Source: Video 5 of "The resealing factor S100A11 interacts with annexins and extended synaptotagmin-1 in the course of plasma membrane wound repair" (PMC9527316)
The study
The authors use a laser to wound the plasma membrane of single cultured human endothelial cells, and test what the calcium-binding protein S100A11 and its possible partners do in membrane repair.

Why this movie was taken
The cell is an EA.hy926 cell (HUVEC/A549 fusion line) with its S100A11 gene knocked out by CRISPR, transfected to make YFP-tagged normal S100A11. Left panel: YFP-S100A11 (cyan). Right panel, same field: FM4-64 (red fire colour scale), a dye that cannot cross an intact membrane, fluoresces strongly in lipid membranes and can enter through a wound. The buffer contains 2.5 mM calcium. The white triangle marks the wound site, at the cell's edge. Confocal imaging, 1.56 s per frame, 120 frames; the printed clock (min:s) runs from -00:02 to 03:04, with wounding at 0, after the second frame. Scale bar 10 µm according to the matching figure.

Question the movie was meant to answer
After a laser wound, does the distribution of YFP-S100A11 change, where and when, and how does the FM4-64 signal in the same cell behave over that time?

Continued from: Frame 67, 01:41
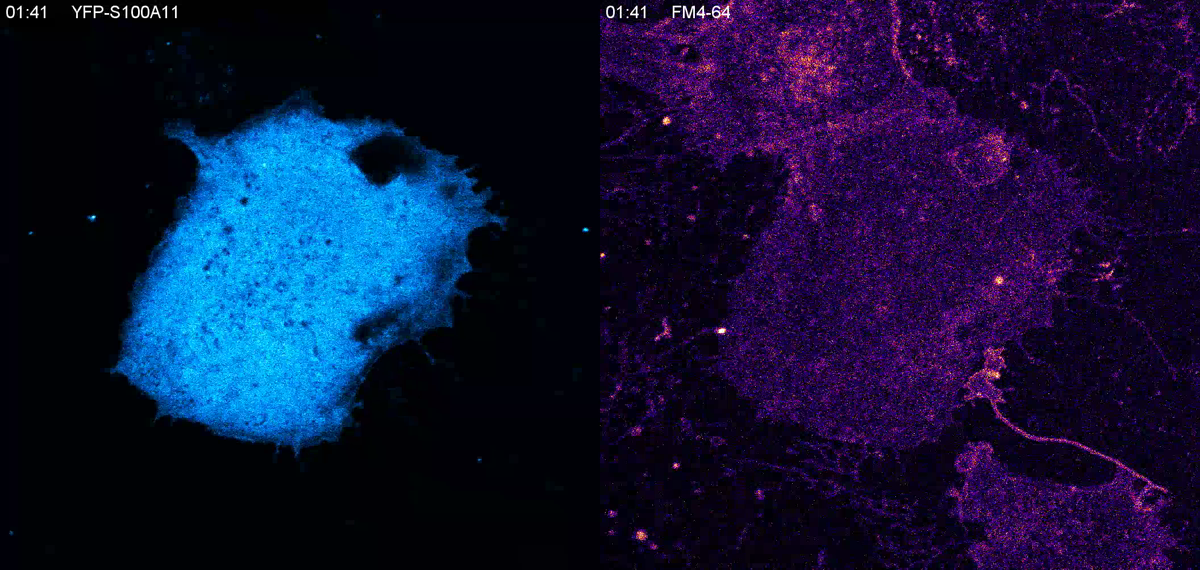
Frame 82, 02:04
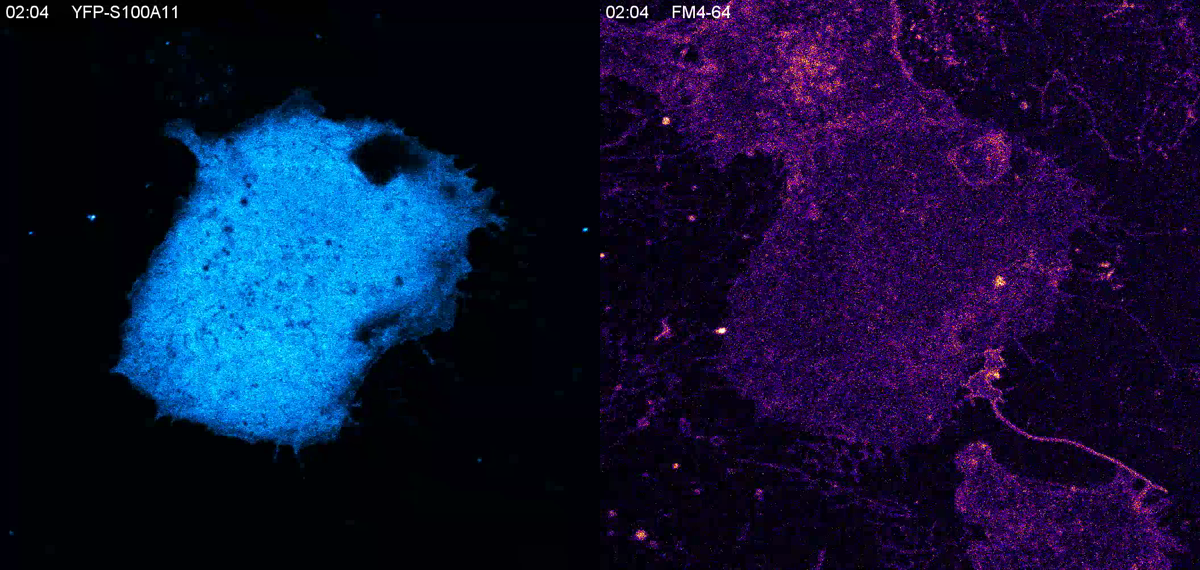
The cell is still quiet at the wound boundary, while the margin beside the void respreads as a thin sheet. Over these 23 s YFP-S100A11 forms no focus or belt, so there is no sign of renewed calcium entry strong enough to recruit it. Along the edge beside the void, the signal extends outward as a dim, smooth strip that fills notches between the small spikes, adding about 5 µm², while the void narrows to a slit. This resembles a lamella flattening and advancing, probably driven by actin assembly: a thinner layer holds less cytosolic S100A11. The concave edge left by the wound does not take part.

FM4-64 haze is perhaps slightly stronger along the same strip. Upper and lower membranes lying closer together within the optical section could explain this without new dye entry, although slow uptake is possible. The remnant outside stays compact and free of YFP-S100A11, so the separation holds.

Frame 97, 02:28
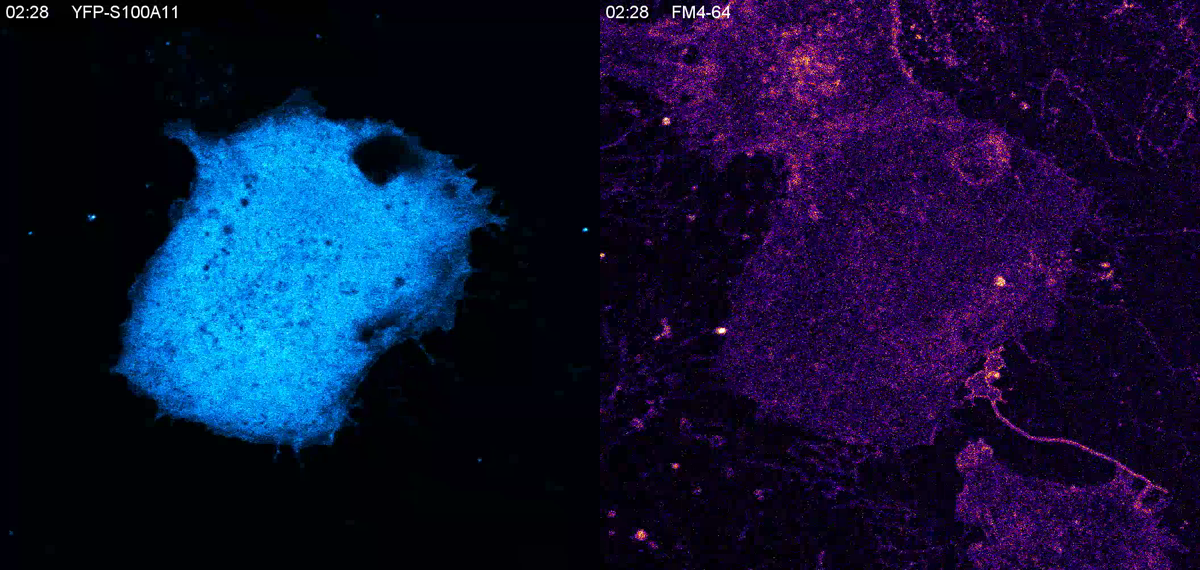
The cell holds its quiet, resealed state, and the margin beside the void keeps respreading, more slowly. Over these 24 s YFP-S100A11 forms no focus or belt, so calcium at the boundary probably stays too low to hold it on membrane. The thin strip beside the void keeps its reduced signal while its outer edge gains a further 2 to 3 µm², about half as much as in the previous interval, and the concave wound edge still does not advance. The void remains a slit with only slight reshaping. Deeper in the cytosol, some S100A11-excluding threads become less distinct while a small oval cluster stands out, probably organelles moving through the optical section.

FM4-64 haze along the strip does not clearly rise further or spread inward. This weakens slow dye uptake as its cause and fits closely apposed membranes in a thin edge better. The remnant and its fibre keep their shape and still exclude YFP-S100A11. More than two minutes after wounding, the separation therefore persists without visible S100A11 enrichment, although a very small leak could still escape detection.

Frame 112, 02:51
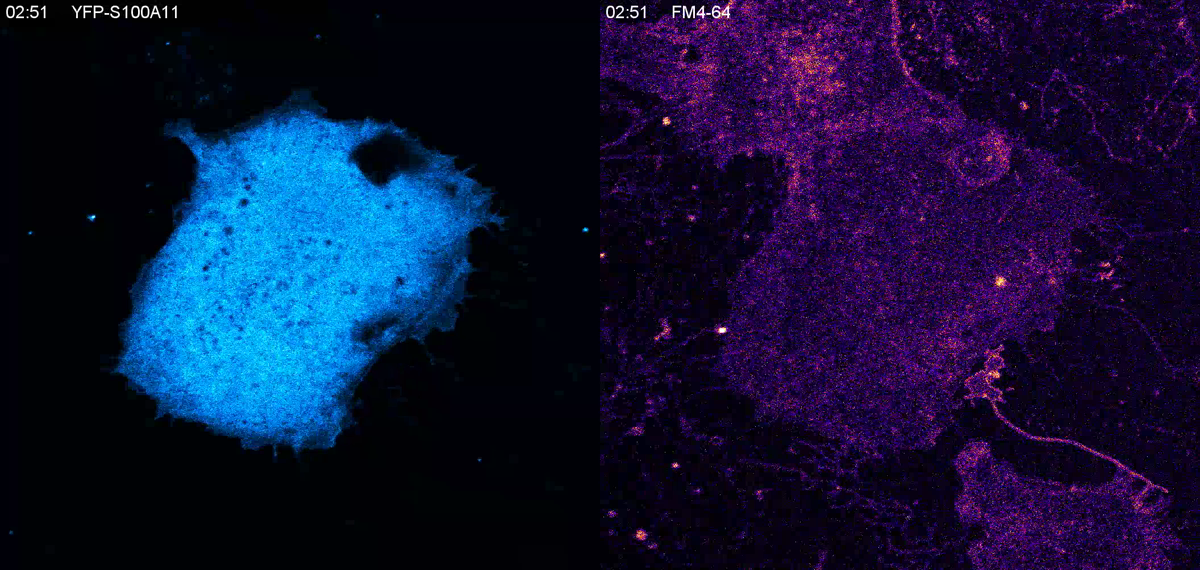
The cell stays resealed, keeps extending the thin margin beside the void, and is thinning its edges more generally, so this remodelling looks less like a response specific to the wound. Over these 23 s, the outer edge beside the void gains another 3 to 4 µm², and the YFP-S100A11-poor rim there becomes wider and more sharply set off from the thicker cytosol. Similar dim rims become clearer along edges away from the wound. A flat lamella is probably advancing beside the void by actin assembly while thicker cytoplasm draws back elsewhere, perhaps through actomyosin flow; a small focus shift could contribute to the rims, since the whole cell dims by a few percent.

YFP-S100A11 gathers nowhere at the boundary, which again suggests no calcium entry large enough to recruit it. FM4-64 haze along the strip does not rise, further weakening the idea of slow dye uptake. The remnant and fibre keep their shape and still exclude YFP-S100A11.

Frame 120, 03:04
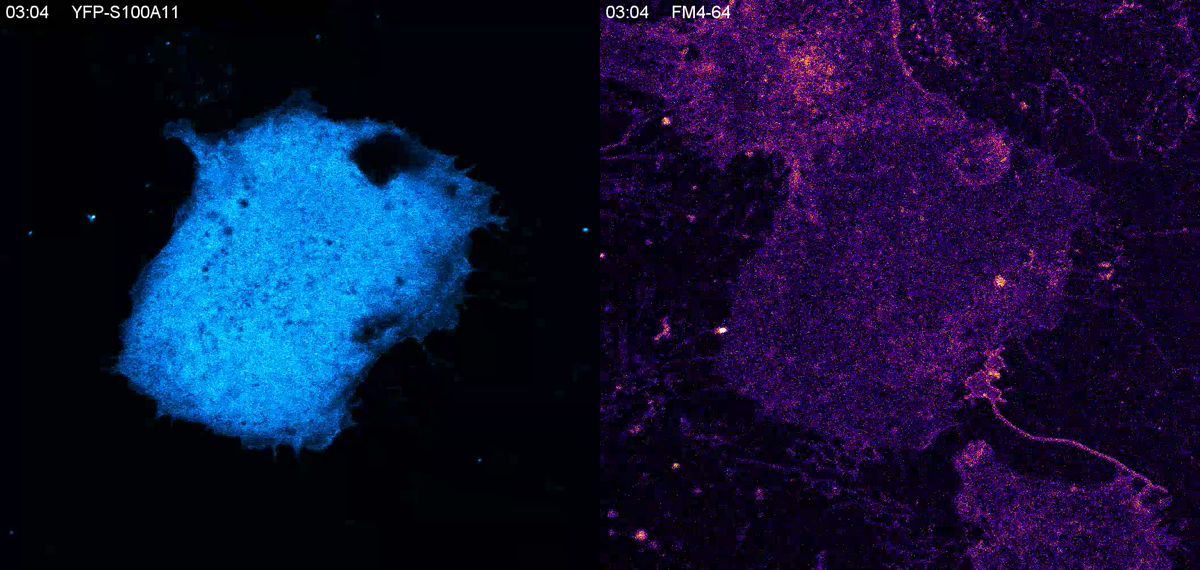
The cell ends the recording resealed and quiet, with its S100A11 back in a soluble, broadly even cytosolic pool. Over these last 13 s YFP-S100A11 forms no focus or belt, the slit-like void barely moves, and the outer edge beside it stops advancing. Small S100A11-excluding organelles shift slightly within the cytosol. The FM4-64-marked remnant and fibre persist outside the edge without YFP-S100A11, and dye still does not spread through the cell body.

Across the movie, S100A11 gathered within seconds at the border of the damaged margin, was mostly gone by about half a minute, and left a separation that lasted to 03:04. This fits a brief, calcium-driven role while the cell isolates damaged membrane, probably with annexins. Neither calcium nor annexins were imaged, and this cell alone cannot show that S100A11 was needed for the seal.

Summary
A torn endothelial cell must stop calcium entry and keep its cytosol. Here it appears to have given up a damaged strip of margin and kept a new edge behind it. Before wounding, YFP-S100A11 was soluble and nearly even. By 00:01 it halved in the wounded margin and rose just behind it, while FM4-64 nearly doubled in that margin. From 00:04 to 00:10 the rise built into a belt between two bright foci, with a weaker plateau some 10 µm deep behind it, and the emptied margin kept its FM4-64-stained membrane. Calcium-loaded S100A11 was probably held on membrane there, perhaps by annexins, with contraction possibly packing the signal. The foci collapsed by about 00:15, one short stretch persisted until about 00:25, and only a thin rim remained at 00:31, as expected if calcium fell after sealing. Total YFP-S100A11 in the cell fell by about 15% in the first 17 s, then held. Between 00:20 and 00:54 a dark gap opened between the new edge and the FM4-64-stained remnant, which shrank slightly and never regained YFP-S100A11. Later the cell respread a thin margin beside the wound, but the wound edge itself did not advance.

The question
Yes, YFP-S100A11 redistributes, and the movie answers this clearly. It builds up behind the wounded margin from 00:01, forms a belt by 00:10, has mostly left the belt by 00:15 to 00:20, and is almost even again by about 00:30. FM4-64 rises in the margin from 00:01 and peaks there at about 00:10 to 00:20. It rises briefly just behind the margin, returning to its starting level within a minute, and otherwise stays in the remnant and its fibre to 03:04 without brightening the cell body. In other movies of the same study, an S100A11-knockout cell without the tagged protein more than triples its internal FM4-64 over about the same time, and a knockout cell expressing the S100A11 CM mutant loses about 60% of its YFP signal and fills with dye. Against those failures, confined dye and retained cytosol here indicate closure within roughly the first 20 s. The exact moment is not shown, and single cells do not prove that S100A11 was needed.

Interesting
First, the cell seems to wall off and abandon its wounded margin rather than patch a hole. I am fairly confident of the lost cytosolic continuity and of the gap, less so of full membrane scission. Other work reports that annexin A2, S100A11 and cortical F-actin together repair ruptured cells by excision (described in PMC11387490). Photobleaching a membrane marker in the remnant would test for a remaining link, and electron microscopy could show it directly.

Second, S100A11 left in steps: the foci collapsed one frame apart, while one short stretch held its signal about 10 s longer. This could mean separate calcium pockets or a small second leak, but local folding is possible; I am moderately sure of the sequence, unsure of the cause. Fast imaging of a calcium reporter, S100A11 and a volume marker together would separate these.

Third, FM4-64 advances along the fibre running from the remnant toward a neighbour, from its base at about 00:07 to some 15 µm away by about 00:20, and then stays bright. Such a travelling front fits dye entering through the torn margin and spreading along the fibre's interior or inner leaflet, and argues against the fibre simply moving into focus. It suggests that the fibre belongs to the abandoned side, while the cell body was already protected. Whether the remnant itself ever reseals is unknown; adding a second impermeant dye late would test it.

